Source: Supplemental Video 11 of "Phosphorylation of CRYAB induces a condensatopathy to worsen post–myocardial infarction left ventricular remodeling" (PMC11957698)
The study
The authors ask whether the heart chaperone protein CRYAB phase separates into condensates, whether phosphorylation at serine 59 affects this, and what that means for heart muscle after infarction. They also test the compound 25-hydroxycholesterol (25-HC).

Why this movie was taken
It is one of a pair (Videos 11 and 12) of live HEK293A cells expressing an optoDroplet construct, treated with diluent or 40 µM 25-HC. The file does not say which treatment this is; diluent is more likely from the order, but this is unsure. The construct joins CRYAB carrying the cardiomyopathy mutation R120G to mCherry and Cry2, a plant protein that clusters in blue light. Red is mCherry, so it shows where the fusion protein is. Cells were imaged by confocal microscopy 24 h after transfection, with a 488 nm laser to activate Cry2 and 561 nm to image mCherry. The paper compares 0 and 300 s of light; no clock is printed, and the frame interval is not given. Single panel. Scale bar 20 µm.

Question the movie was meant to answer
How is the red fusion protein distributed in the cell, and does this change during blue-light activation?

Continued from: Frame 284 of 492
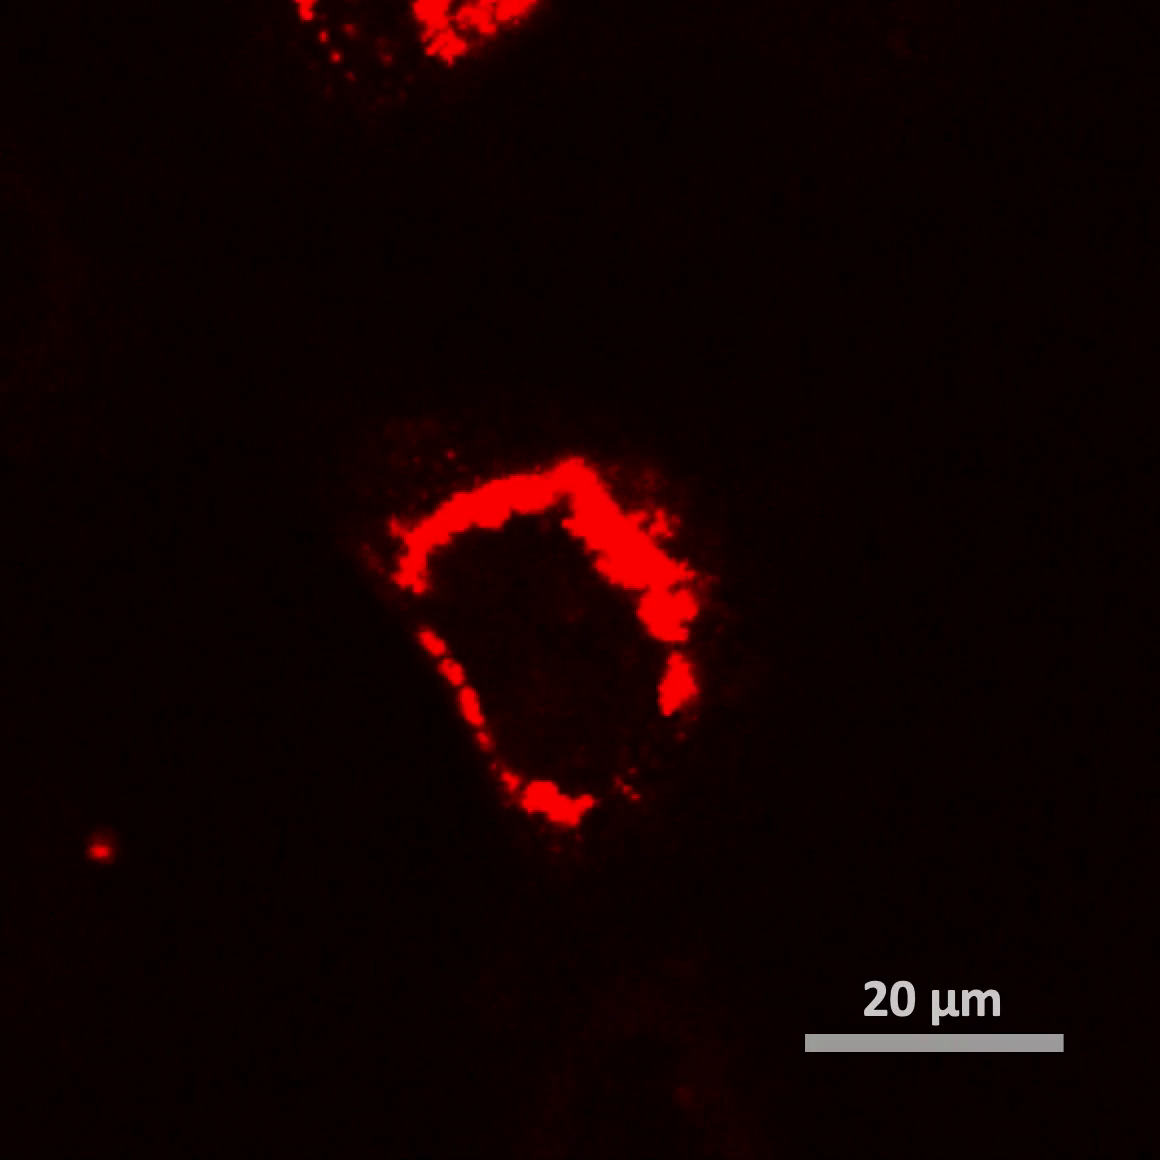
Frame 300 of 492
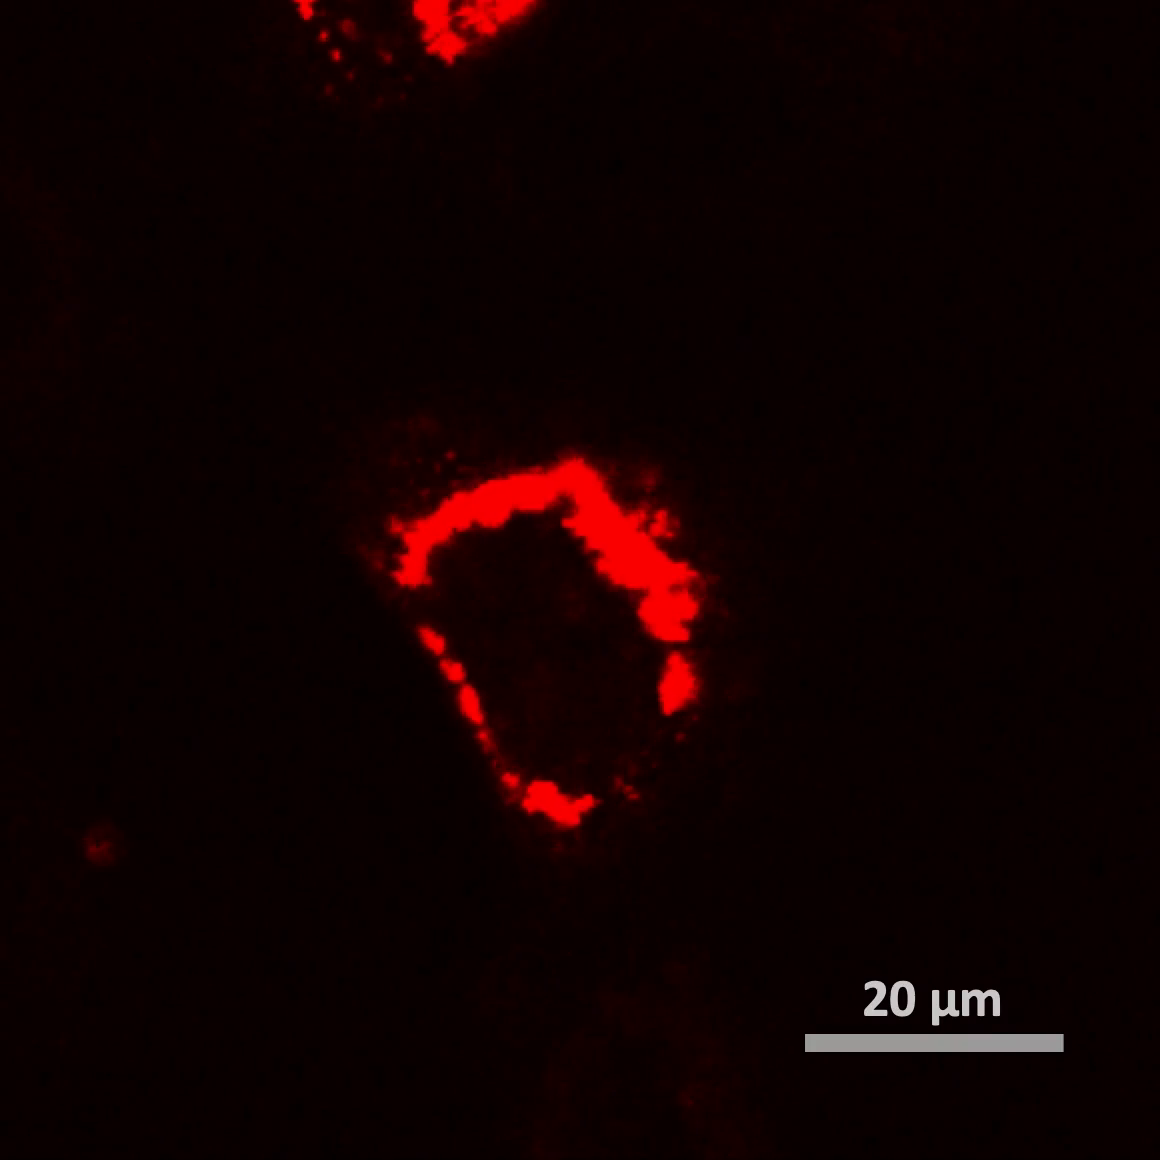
The R120G fusion stays in its perinuclear assemblies, and Cry2 activation still recruits no visible new condensates in the cytoplasm or presumed nucleus. The thick masses keep their corners and fringe. The tip of the thick mass and the leading small clump again shift together, by about 0.2–0.3 µm, so the cell probably continues to carry them as separate pieces. The smallest clumps near the end mass look thinner and dimmer without joining their neighbours, which could be a slight focus change or a little less protein in the plane.

The isolated body loses most of its mCherry signal in a single step and leaves a dim, rounded outline, much as it looked when it was faint before. Having recovered from such a state earlier, it has more likely tilted or left focus than dissolved. The neighbouring cell's tiny spots change in both directions, some fading and others appearing, so they give no sign of coordinated light-driven assembly.

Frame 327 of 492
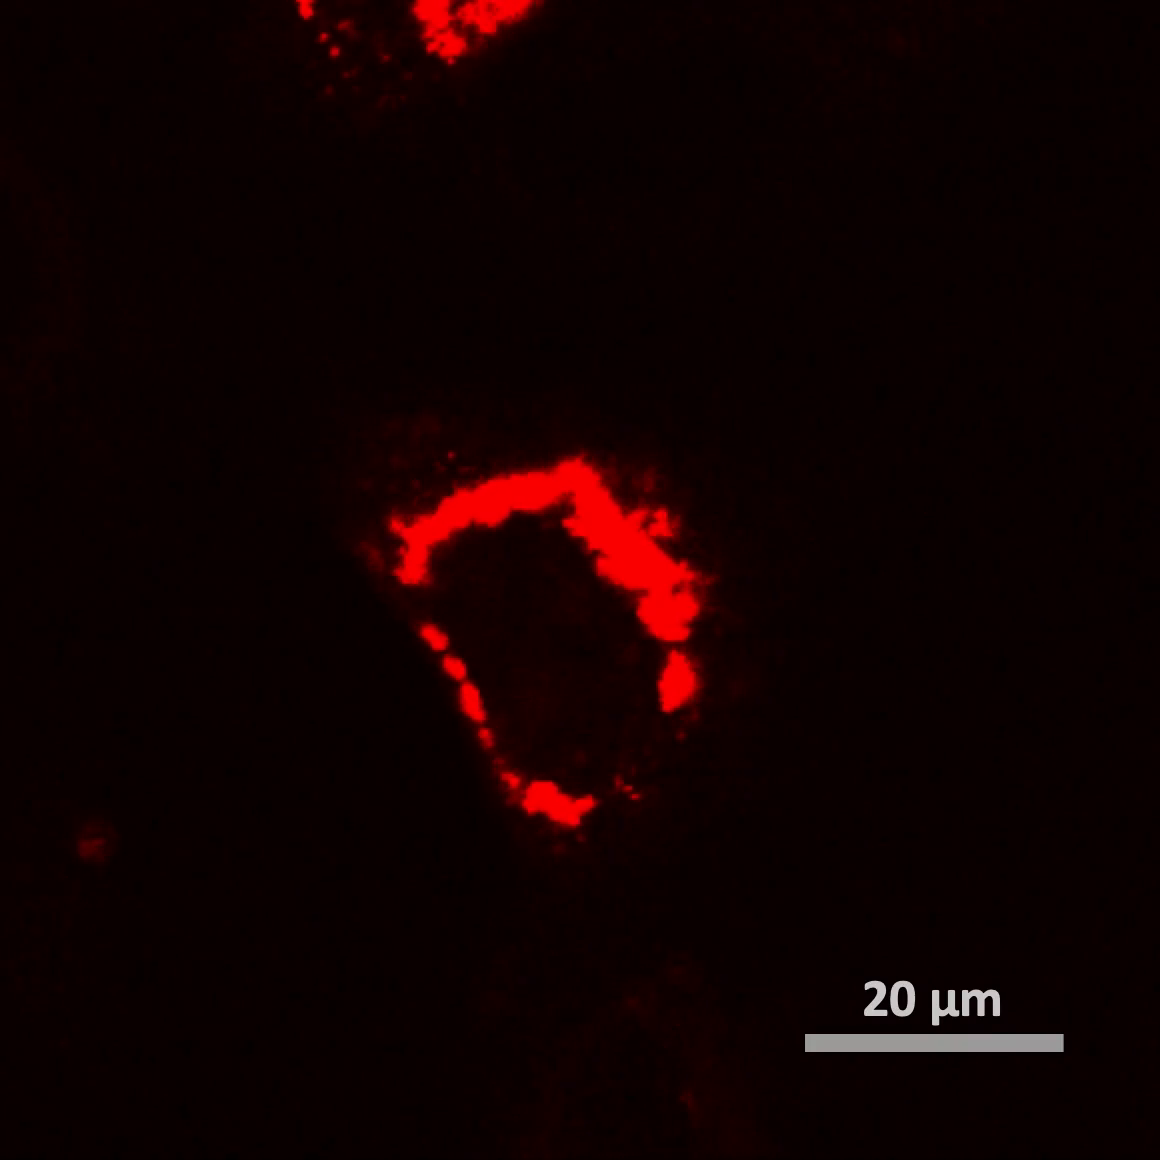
The R120G fusion stays in its perinuclear assemblies two-thirds of the way through the movie, and Cry2 activation still produces no visible condensates in the cytoplasm or presumed nucleus. The thick masses keep their outlines, and the small clumps slide another 0.2–0.4 µm along the cell margin, so the cell still creeps at about the same slow pace as before. The leading clump moves farthest, so the row keeps stretching. A small bead at the lower end of the row looks a little more distinct from its neighbours. That is the opposite of coalescence, but it is close to the resolution limit and a slight focus change could cause it.

The isolated body remains dim and moves about 0.6 µm late in the interval while the ring hardly moves, so it is probably a loosely held or floating particle. Its signal has not recovered, so loss of focus remains likely but untested this time. If the movie spans 300 s, about 200 s of light have now passed, which further favours a fusion already held in aggregates, with little soluble protein to recruit.

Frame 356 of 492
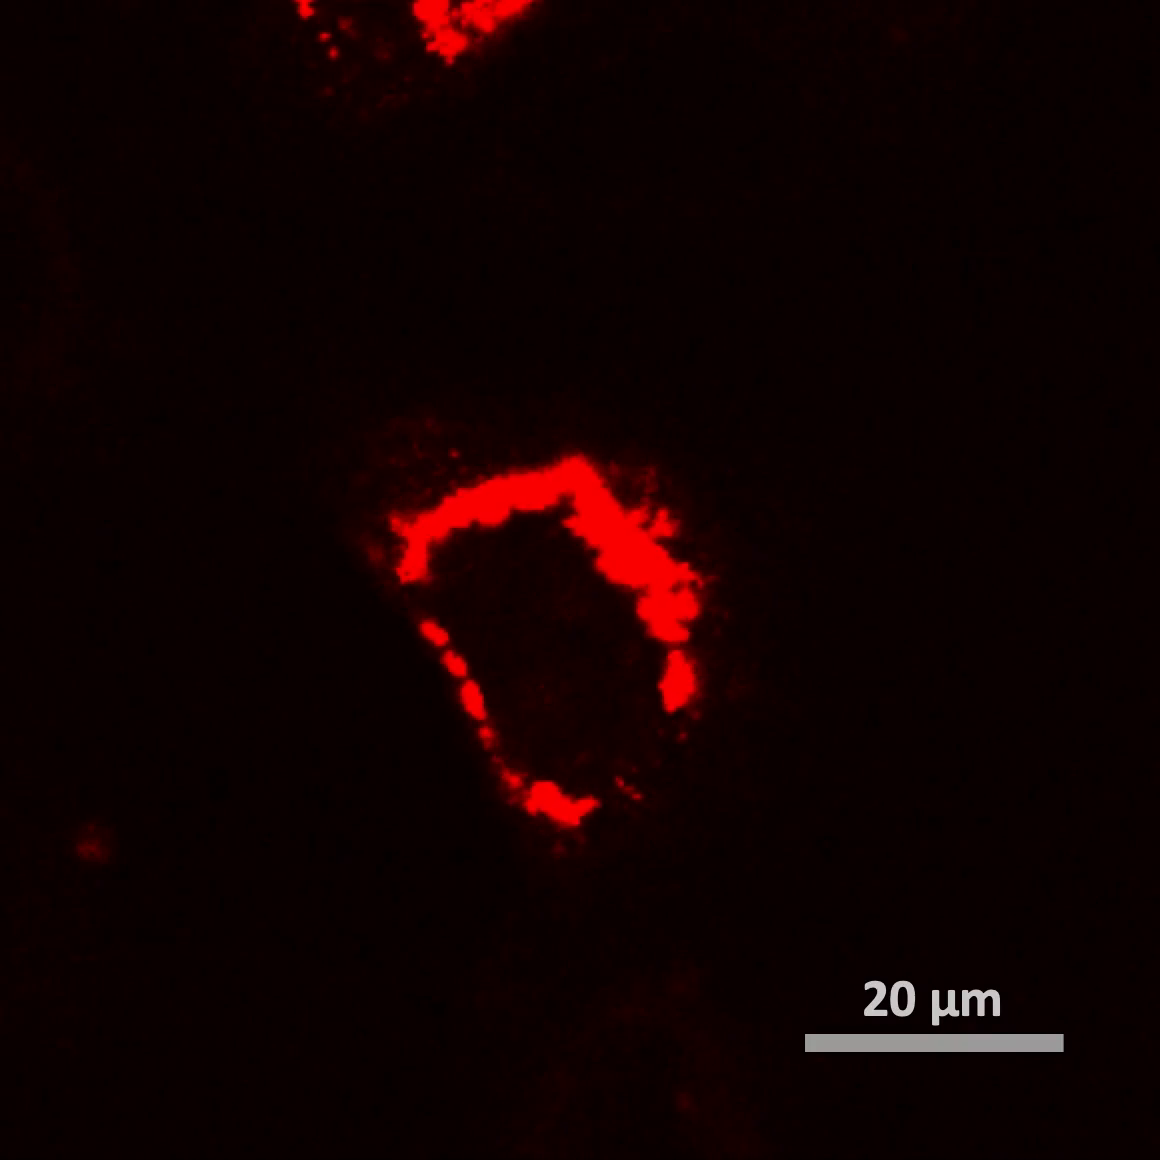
The R120G fusion stays in its perinuclear assemblies while the cell's slow creep continues. The leading small clumps and the tip of the thick mass ahead of them move together by about 0.3 µm, the rest of the row by less, and the end mass by about 0.1 µm. The clumps keep their order, and the thick masses keep their corners and ragged fringe. The bead low in the row that had looked more distinct gains no clearer separation, so that change was probably a slight focus shift rather than a clump breaking away.

Cry2 activation still produces no visible new condensates in the cytoplasm or presumed nucleus. The faint specks outside the masses, including the one beyond the thick mass, flicker in brightness without a lasting gain. This again fits a mutant already held in aggregates with little soluble protein to recruit, though saturation would hide protein joining or exchanging within the masses. The isolated body stays dim and rounded; without recovery, loss of focus remains likely but unproven, and some loss of mCherry is possible.

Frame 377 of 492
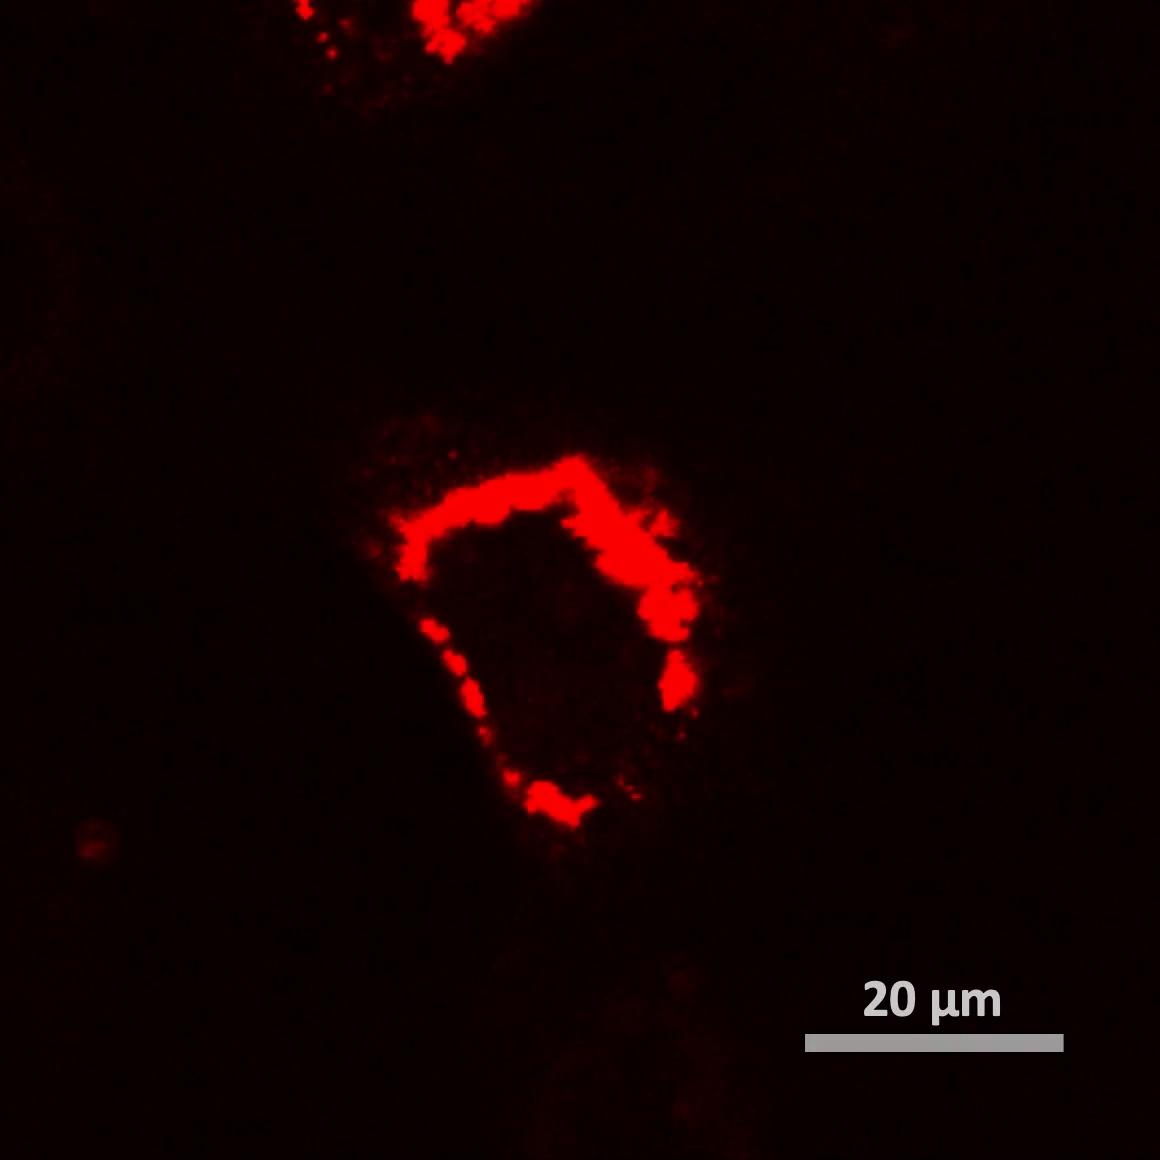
The R120G fusion keeps its perinuclear arrangement, and Cry2 activation still adds no visible condensates, but the weakest parts of the assemblies lose some mCherry signal. The small clumps look slightly slimmer, and the bead at the lower end of their row now stands apart from the end mass because the dim material linking them fades. None of the pieces moves by more than about 0.2 µm, so the bead was not pulled away.

The neighbouring cell's clumps also thin and show clearer gaps. A small shared focus shift therefore fits better than fission or dissolution in one cell. Substantial bleaching is unlikely, because the dim, unsaturated fusion in the presumed nucleus and around the masses has kept its level since the start, and bleaching should lower it too. That steady level also gives no sign that Cry2 is draining a soluble pool into the clumps. The isolated body stays dim, with a faint rounded outline around a slightly brighter spot, so its earlier signal has not returned.

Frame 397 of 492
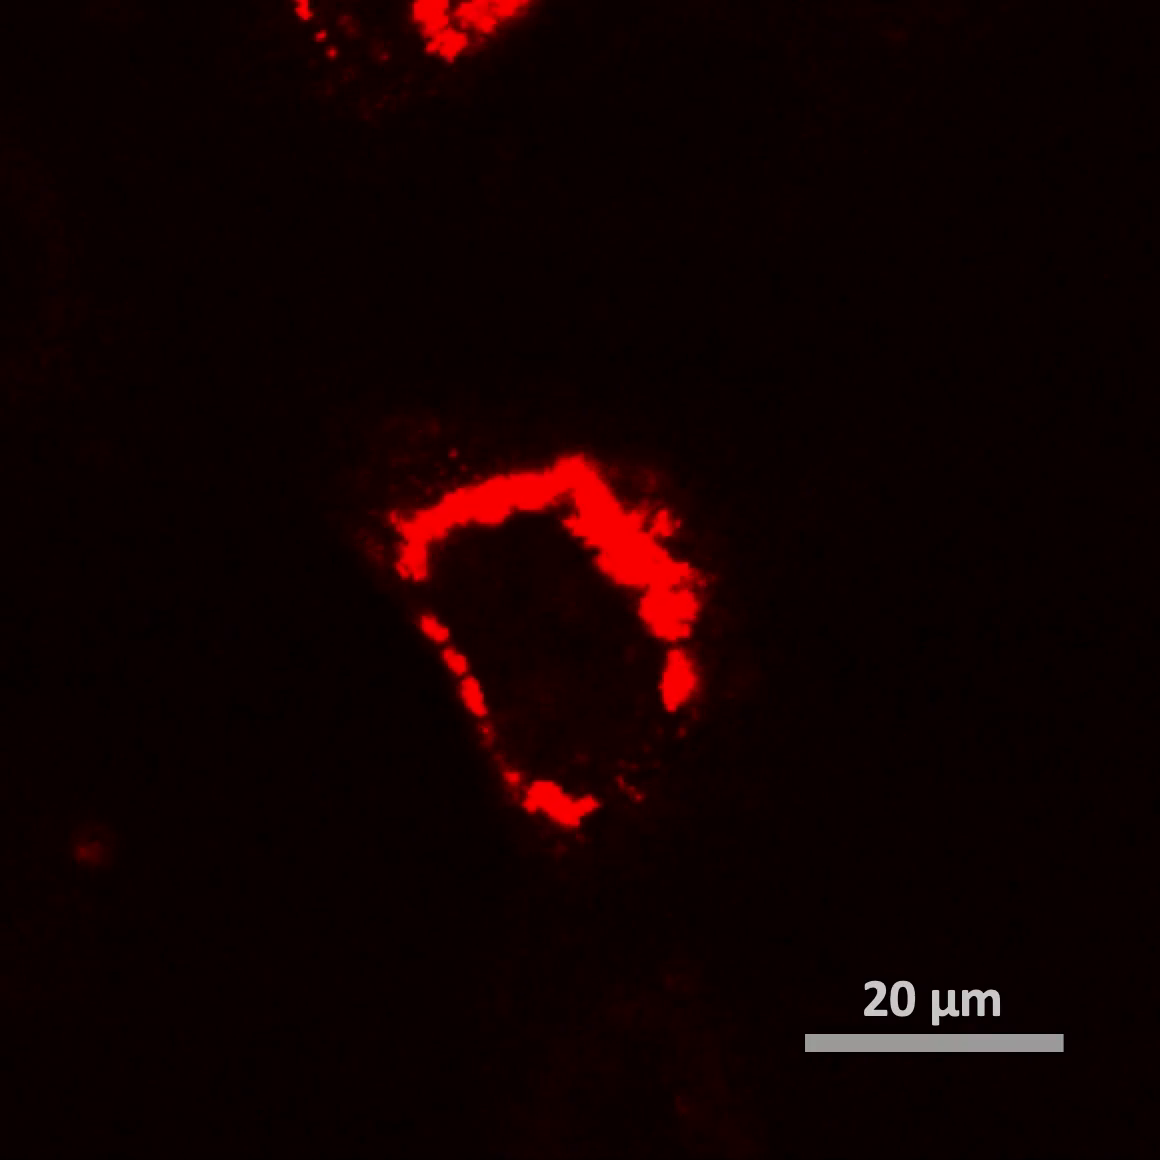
The R120G fusion stays in its perinuclear assemblies, and Cry2 activation still adds no lasting condensates in the cytoplasm or presumed nucleus. The thick masses keep their corners and fringe, and the cell carries the small clumps by no more than about 0.2 µm.

The weakest part of the row continues to lose mCherry signal. The small clump between the brighter upper clumps and the end mass fades to a faint trail, while its neighbours stay in place without absorbing it. A small local tilt or focus shift is the likelier cause, because the dim diffuse fusion elsewhere in the cell holds its level and some faint specks in the neighbouring cell become slightly clearer, neither of which general bleaching would allow. Loss of protein from this one clump cannot be excluded.

The isolated body shifts about 0.4 µm and stays dim, as expected for a loosely held particle.

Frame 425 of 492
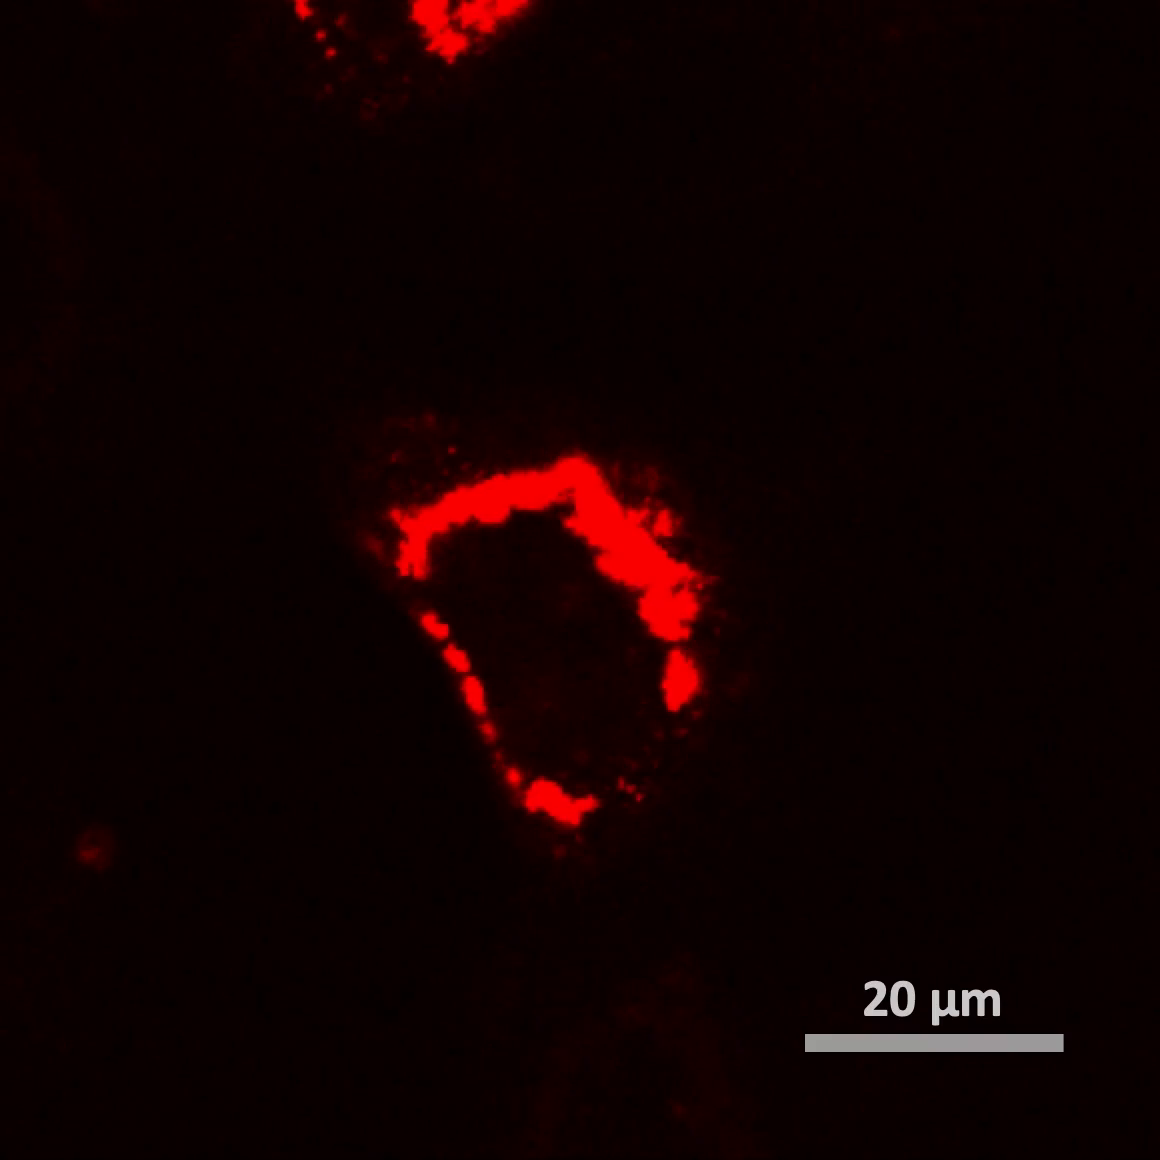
The R120G fusion stays in its perinuclear assemblies, but the part of the row that had been fading regains some mCherry signal. The small clump between the upper clumps and the end mass reappears as a weak but distinct bead, and the fine specks on the other side of the end mass become slightly crisper. Bleaching or dissolution would not readily reverse like this, so a small focus shift or tilt fits better. Cry2-driven recruitment could also brighten a bead, but the gain only partly restores an existing one.

The thick masses keep their corners and notches, and the clumps do not fuse while the leading ones slide about 0.3 µm farther along the cell margin. With no new population of condensates in the cytoplasm or presumed nucleus, the fusion still behaves like pre-formed, solid-like or tethered aggregates, though exchange within the saturated masses cannot be seen.

